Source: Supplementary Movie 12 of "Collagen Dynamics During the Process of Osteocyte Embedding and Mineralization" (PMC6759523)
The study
The authors film primary calvarial (skull bone) cells from 7 to 8 day old transgenic mice, grown in osteogenic medium so that they form mineralizing bone nodules, to follow how collagen is assembled and how osteocytes become embedded in it.

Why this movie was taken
It is one of several close-up movies following individual cells in the collagen matrix. Green is GFPtopaz-tagged type I collagen. Red is tdTomato, switched on by Dmp1-Cre, which marks preosteocytes and osteocytes (and some late osteoblasts); cells without tdTomato are not labelled red. One merged panel, widefield fluorescence, one image every 30 min; the printed clock runs from 6.2 to 9.2 days. White arrowheads mark two sites the authors follow. No scale bar is visible in the frames supplied.

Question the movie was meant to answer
What happens over time at the marked sites, in reporter signal, cell movement and surrounding collagen?

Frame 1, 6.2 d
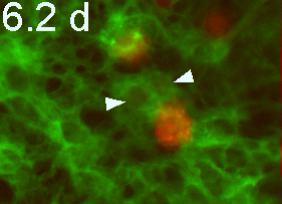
Osteoblasts in this bone-forming culture secrete type I collagen, which assembles into the scaffold that later mineralizes. Some of them stop being surface matrix-makers and become osteocytes, each enclosed in a lacuna. Collagen-GFP reports both procollagen still inside cells and fibrils already deposited. Dmp1-Cre marks the transition: once Cre has recombined the reporter, tdTomato expression is permanent, so its first appearance dates a cell's commitment, with a lag while the protein accumulates, but later brightness does not track current Dmp1 activity.

At 6.2 d the matrix is already an interconnected collagen meshwork, with dark, rounded gaps that are probably occupied by unlabelled cells. Differentiation is uneven: one cell beside the marked sites is strongly tdTomato-positive, while another farther off combines tdTomato with bright collagen-GFP granules, consistent with a cell still making collagen, although widefield overlap could place matrix above or below it. The two marked sites have almost no tdTomato. Each is a dim, rounded area within hazy collagen, clearest at the site farther from the strongly positive cell, so each probably holds a cell that has not yet clearly activated the reporter. The movie can test whether these sites turn on tdTomato in place or receive positive cells from elsewhere, and whether collagen closes around them before or after.

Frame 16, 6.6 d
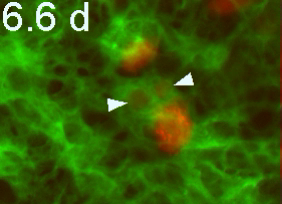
The two marked sites now appear to be turning on the Dmp1-Cre reporter in place. A faint tdTomato signal builds up within each small, rounded profile over 7 to 8 hours, with the site nearer the bright cell slightly ahead of the other, and no positive cell travels into either. This fits resident cells starting to accumulate tdTomato after recombination as they enter the preosteocyte programme. The signal is weak, so out-of-focus light or a small focus change could contribute, although the discrete outlines argue against simple spill from the neighbour.

That neighbour briefly pushes a process toward the nearer site around 6.3 d, then withdraws it while its body stays put, so being strongly tdTomato-positive does not make a cell immobile. Another positive cell migrates away. The collagen-rich tdTomato cell shifts slightly while the bright granules lag behind, which weakens my earlier reading that they are inside it; some are probably matrix-bound. Collagen-GFP brightens gently across the whole field, by roughly a tenth, which could be matrix gain or a change in detection, but nothing closes in around the marked sites.

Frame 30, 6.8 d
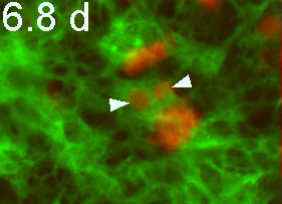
Both marked cells keep accumulating tdTomato where they sit, strengthening the case that they switched the reporter on in place. The signal roughly doubles over about 7 hours in both profiles, as expected when a stable protein builds up after Cre recombination. The strongly positive neighbour brightens too, but only by about a tenth, and no positive cell enters either site, so spill from it is now a weaker explanation. As the signal grows, the farther profile shows a slightly pointed outline, possibly its first short processes. Collagen between and around them keeps its arrangement, so reporter onset is proceeding without obvious local matrix build-up.

The collagen-rich tdTomato cell elongates away from its bright granules, which stay put, further supporting their attachment to matrix. It also gains total tdTomato as it stretches, so it too is probably still accumulating reporter, unless it has moved into better focus. The large neighbour reshapes and extends its edge while remaining in place.

Farther away, tdTomato appears within a previously dark collagen gap at about 6.7 d and climbs steadily over the next hours. That gradual rise fits another cell starting expression, but a cell coming slowly into focus could look the same. Other positive cells appear at the field's edge, probably by migration.

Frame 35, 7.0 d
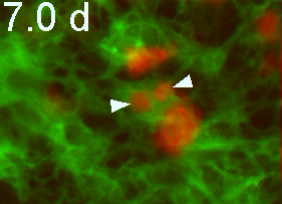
The two marked cells are now accumulating tdTomato quickly: each gains about a third more signal in 2.5 hours, close to the steepest part of their rise, so the reporter is probably being expressed strongly in both. They keep the same positions and spacing. The farther profile is not perfectly round but has a slightly pointed rim, as short processes would give. Their small size relative to the positive neighbour would also fit nuclei, which untargeted tdTomato fills and procollagen is excluded from; processes arising directly from the rim would make whole small cell bodies likelier. The surrounding collagen shows no clear gain or closure, and widefield cannot separate matrix from procollagen in cytoplasm above or below, so a closed lacuna is not yet shown.

The tdTomato cell beside the bright granules draws its bulk toward one end, leaving a tapered tail, probably by actomyosin contraction, while the granules barely move. The large neighbour looks smoother, but the image also softens briefly, so a real change in its outline is uncertain; it does not leave.

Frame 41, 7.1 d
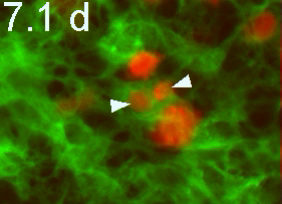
The tdTomato cell beside the collagen granules finishes pulling in its tail and rounds up, over about 3 hours. Its outline shrinks by about a fifth and its signal becomes more intense, yet its total tdTomato hardly changes, so the same stable protein now sits in a thicker, more compact cell rather than expression having risen. Contractile retraction would explain this, though rounding before division or death remains possible. The granules again stay behind and overlap it less, as expected for matrix-bound collagen.

The marked pair hold their positions and keep gaining tdTomato, the profile nearer the large neighbour clearly (by about a fifth) and the other only slightly. The farther profile keeps a star-like rim of short projections. Collagen around them shows no closure. The large neighbour remains in place.

The cell in the distant collagen gap slides out and spreads alongside it within about 2 hours, leaving the gap dark, while its tdTomato goes on rising. Its signal had grown gradually from nothing before it moved, so a cell that switched on the reporter and is still motile fits well, although one rising from another depth is not excluded.

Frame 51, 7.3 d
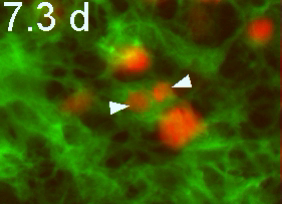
The tdTomato cell beside the collagen granules reverses course. Having pulled in its tail, it pushes back into the granule-rich matrix, and from about 7.2 d a softer lobe with mixed tdTomato and collagen-GFP signal spreads over the edge of that patch. Because the collagen stays put while the cell comes to it, overlap explains the mixed signal better than renewed collagen synthesis. The cell neither divides nor fragments, so its rounding now looks like a pause between contraction and protrusion, probably part of crawling over or within the matrix.

The large neighbour gradually compacts without leaving: its outline shrinks by more than a tenth while its total tdTomato stays nearly constant, as contraction would give. A distant positive cell also rounds up.

The marked pair stay in place, with little further tdTomato gain over these 5 hours. The farther one keeps its short projections at the same angles, as anchored processes would behave. Their stillness while both neighbours move suggests that they are more firmly anchored or confined, but the surrounding collagen shows no new closure.

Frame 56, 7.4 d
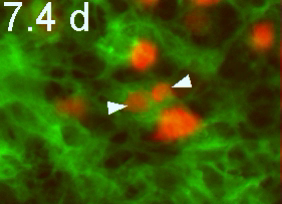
The tdTomato cell beside the collagen granules abandons its probe into that matrix. Over about 2.5 hours it pulls its soft lobe back, rounds up and shifts off the patch, while the granules and surrounding fibrils stay put. The mixed tdTomato and collagen-GFP signal shrinks to a narrow rim where they still meet, which strengthens the overlap explanation over collagen synthesis by this cell. Its repeated protrusion and retraction suggests weak or short-lived adhesions, and it is evidently not locked into a lacuna.

The large neighbour remodels more than it travels: it draws in its broad far side and, midway through, extends a blunt point along the matrix edge, becoming flatter and wider. Actomyosin contraction on one side with protrusion on another probably drives this, although tilting in depth could contribute.

The marked pair keep their shape, spacing and tdTomato level. Collagen around them neither closes in nor is visibly displaced by the neighbour's reshaping, so they still appear anchored, but embedding remains unproven.

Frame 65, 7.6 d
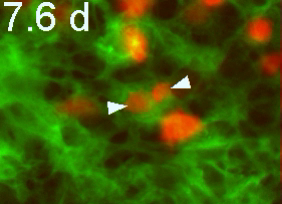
The tdTomato cell beside the collagen granules re-engages the patch it had just left, so its 7.4 d withdrawal was a pause rather than abandonment. It stays round at first, then a mixed-signal edge widens where it meets the granules. Late in these 4 to 5 hours it elongates and moves quickly over them. The brightest mixed spot now lies within its outline, about where a granule sat at its rim before, so the cell has moved over or under fixed collagen; uptake or new synthesis is not needed. Repeated probing suggests a cell testing adhesions to this matrix. A second positive cell arrives just beyond the patch.

The large neighbour retracts a trailing corner, flattens, then draws in again, probably through local actomyosin contraction, without migrating away.

The marked pair remain fixed, the farther one with its short projections unchanged. The nearer cell's tdTomato has held level since about 7.1 d and the farther one creeps up only slightly, so accumulation has slowed sharply, perhaps because synthesis now nearly balances loss. The surrounding collagen still shows no closure.

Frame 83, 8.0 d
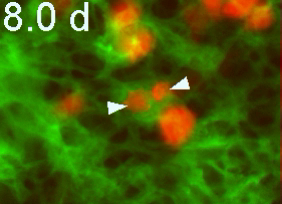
The motile tdTomato cells keep crawling and changing shape over a matrix that holds still, while the marked pair stay put. Over roughly 9 hours, the cell on the collagen granules rounds up and broadens without leaving them. Its brightest mixed spot barely moves as the cell outline shifts around it, further support for fixed collagen lying above or below the cell. The second positive cell advances until the two appear to touch, with mixed signal where they meet the patch, so overlap again explains it best.

A distant positive cell moves away to join others, uncovering collagen where it had sat, and another leaves the field. A previously elongated, faint cell compacts and looks brighter, probably through greater thickness or a change in depth. The large neighbour shifts from broad to upright and rounded, apparently by cortical contraction, but remains in place.

The marked pair keep their spacing and gain tdTomato only slowly, by about a tenth. The farther one is clearly star-shaped, with short projections at fixed angles, which resembles the processes of an embedding osteocyte more than a crawling cell. Collagen around the pair shows no closure, so embedding cannot be timed here.

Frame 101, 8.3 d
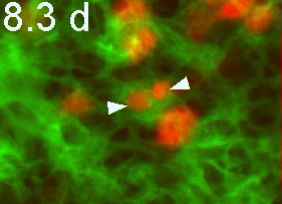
The large tdTomato-positive neighbour reshapes again without leaving. By about 8.1 d it has pushed out opposite corners, one toward the dark gap beside the nearer marked site and one along its lower matrix edge, and it then keeps this broader, angular form. Its signal looks softer and patchier, probably because spreading thins the same tdTomato pool, though a change in depth could do the same. The fainter positive cell on the other side of the pair widens early and creeps slightly toward them.

On the collagen granules, tdTomato signal shifts off part of the patch and exposes collagen again, while the bright mixed spot hardly moves, so overlap with fixed matrix still fits best.

The marked cells hold their positions, but they are not static. The farther one draws in its outline by around a tenth without losing brightness, and the nearer one gains a little tdTomato. The farther cell keeps its fixed short projections, and small tdTomato-positive specks with a thin link reach from its rim toward the other cell, probably short processes that may touch between the pair. Collagen around them shows no closure, so the farther cell is compacting within an unchanged space rather than being squeezed by visible matrix.

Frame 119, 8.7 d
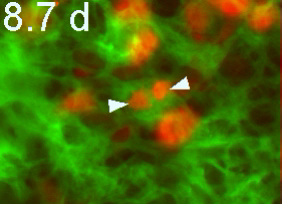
More cells appear to be switching on the Dmp1-Cre reporter, this time inside gaps that the collagen already outlined. Over about 9 hours, tdTomato rises smoothly in three dark gaps: one just below the marked pair, one between the granule patch and the fainter positive cell, and, more weakly, an elongated gap between the granule patch and the pair. No positive cell enters them, and the signal takes on the gaps' existing shapes, as expected if resident, previously unlabelled cells are accumulating tdTomato after recombination. This supports my 6.2 d guess that such gaps hold cells, and here the surrounding collagen outline precedes visible reporter. It does not prove full enclosure, since widefield cannot show what lies above or below. From the gap below the pair, a faint thin strand begins to extend away from them late in this interval, probably a process of the cell inside.

The marked pair stay put, the farther one gaining about a tenth more tdTomato and the nearer one hardly any, with no collagen closure, so they now look like earlier members of a staggered transition. The large neighbour draws in its lower edge and stays angular, while the fainter cell broadens slightly.

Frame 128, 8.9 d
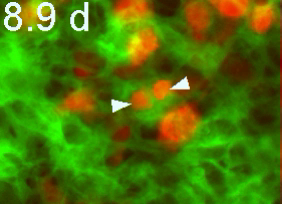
The cell in the gap just below the marked pair appears to be extending a process. A thin tdTomato-positive strand, already faint at the start of these 4 to 5 hours, thickens and brightens along the near end of a third gap beneath it, leaving the rest of that gap dark. Its signal roughly doubles smoothly and stays continuous with the cell above, so an outgrowing or gradually filling process fits better than reporter onset in a separate resident cell; it stands out more at the end partly because the image sharpens. The gap above it keeps brightening within its existing shape, still consistent with in-place expression, and so do the gap near the fainter cell and the elongated one beside the granule patch.

The large neighbour draws in its lower edge, leaving the adjacent gap darker, and rounds up slightly toward its opposite side, probably by cortical contraction. Its late mottling coincides with the sharper image, so it need not mean new collagen.

The marked pair show little further tdTomato gain. The farther profile looks a little rounder and may have edged toward its partner, but the shift is marginal. Collagen around them shows no closure.

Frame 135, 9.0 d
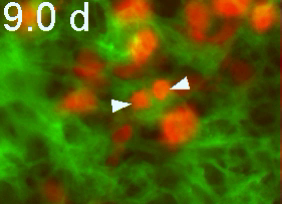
A gap between the granule patch and the fainter positive cell gains tdTomato unevenly. One end, which has been brightening gradually, remains the brighter edge of a dim profile for most of these 3 to 4 hours. Then, within about the last hour, signal spreads through the gap and toward the fainter cell. That step is too fast for reporter build-up alone, so a second positive cell or a process probably moved in or rose into focus on top of the earlier in-place onset.

In the third gap below the marked pair, the thin strand persists and brightens a little, still joined to the cell in the gap above, as a process would be. Farther off, positive cells near the field's edge brighten a curved band around a dark gap, probably a process bending around an unlabelled cell, and a dim cell beyond the nearer marked site changes shape and shifts, so it is motile.

The large neighbour becomes more compact and loses its mottling. Collagen-GFP blurs and dims broadly at the same time, so focus or exposure explains this better than matrix loss. The marked pair stay fixed, with no clear tdTomato gain or collagen closure.

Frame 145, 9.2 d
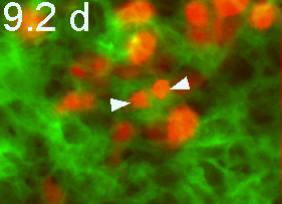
Motile tdTomato cells keep redistributing through the collagen gaps, while the marked pair finish the movie where they began. The gap near the fainter positive cell first concentrates tdTomato at one end over about 4 hours; a second compact spot then appears abruptly at its other end. Separate processes or overlapping cells could explain this, and division is not shown. The cell in the gap below the pair shows thin arms reaching past its gap on more than one side, like a young osteocyte extending processes. The dark gap beside the large neighbour gains tdTomato over the last 2 to 3 hours, as that cell's body draws away from it, so an entering process is likelier than new expression. A distant dim cell elongates, migrates and merges with the positive cells at the field's edge, leaving a dark gap.

Across the movie, the marked pair gained tdTomato in place, fastest before about 7.1 d and slowly afterwards, then remained anchored within collagen already present at the start. The farther one became smaller and brighter and kept short, fixed projections. That fits preosteocyte commitment without migration. No closure around them is resolved, so embedding remains plausible but unproven.

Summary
Osteoblasts secrete type I collagen into a shared scaffold, and some then commit to becoming osteocytes within it. Dmp1-Cre makes this commitment visible: recombination permanently enables tdTomato, which then accumulates. At 6.2 d the collagen meshwork was already established and the two marked sites had almost no tdTomato. Both gained it in place, fastest from about 6.6 to 7.1 d and slowly after that, and stayed nearly fixed to 9.2 d. The farther one kept a star-like rim of short projections at fixed angles and became smaller and brighter after 8 d. Their larger tdTomato-positive neighbour repeatedly contracted and protruded but did not leave. Another positive cell crawled, rounded up and re-engaged a patch of bright collagen granules, while the patch held still. After 8.3 d, tdTomato rose gradually in several collagen gaps, probably in resident cells, and other signals arrived with moving cells or processes. Collagen-GFP brightened slowly across the field, but the main strands kept their arrangement, so cells changed state and position faster than the scaffold was rebuilt.

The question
The movie answers this partly. Reporter signal and movement are clear: the marked sites are nearly tdTomato-negative at 6.2 d and distinctly positive at 7.0 d, and no positive cell enters either, so resident cells probably switched the reporter on. Their rise then slows: between 7.3 and 9.2 d the nearer gains about a quarter and the farther more than half, the farther partly by compacting. They barely move while neighbours reshape or migrate. Collagen surrounds the pair from 6.2 d, and the collagen-poor space at the farther cell shows no clear narrowing by 9.2 d. Fixed position and short projections fit an embedding osteocyte, but Dmp1-Cre also recombines in osteoblasts and lining cells (PMC4578942), and widefield images cannot establish enclosure or mineralization, so embedding remains unproven.

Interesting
First, the adjacent marked cells turn on tdTomato within hours of each other. They could be sister cells or share a local cue. The near-synchrony is fairly clear, but its cause is a guess; lineage tracing from earlier times would test kinship. A thin link between them around 8.3 d could be contacting processes; confocal imaging with a membrane label and connexin 43 staining would test that.

Second, tdTomato-positive cells keep moving, and one whose signal grew gradually in a collagen gap from 6.7 d then slid out of it, so reporter activation does not itself immobilize cells. The study's companion movie is titled as showing the reporter turning on in motile, post-mitotic cells, which agrees. I am confident of the movement, less so of maturity. E11/podoplanin, which regulates osteocyte dendrite initiation and elongation (PMC9718876), and sclerostin could be stained after tracking to relate motility to stage, and blocking myosin II could test whether contraction drives it.

Third, the gap just below the pair is outlined by collagen from the start and appears to widen by 8.2 d, before tdTomato rises in it and thin arms extend. Matrix could shape the space around a cell before its reporter becomes visible, perhaps helping trigger commitment. Confidence is moderate for the order, low for the widening being real growth rather than focus, and low for causation; three-dimensional imaging with a membrane label, then local collagen disruption, could test these.

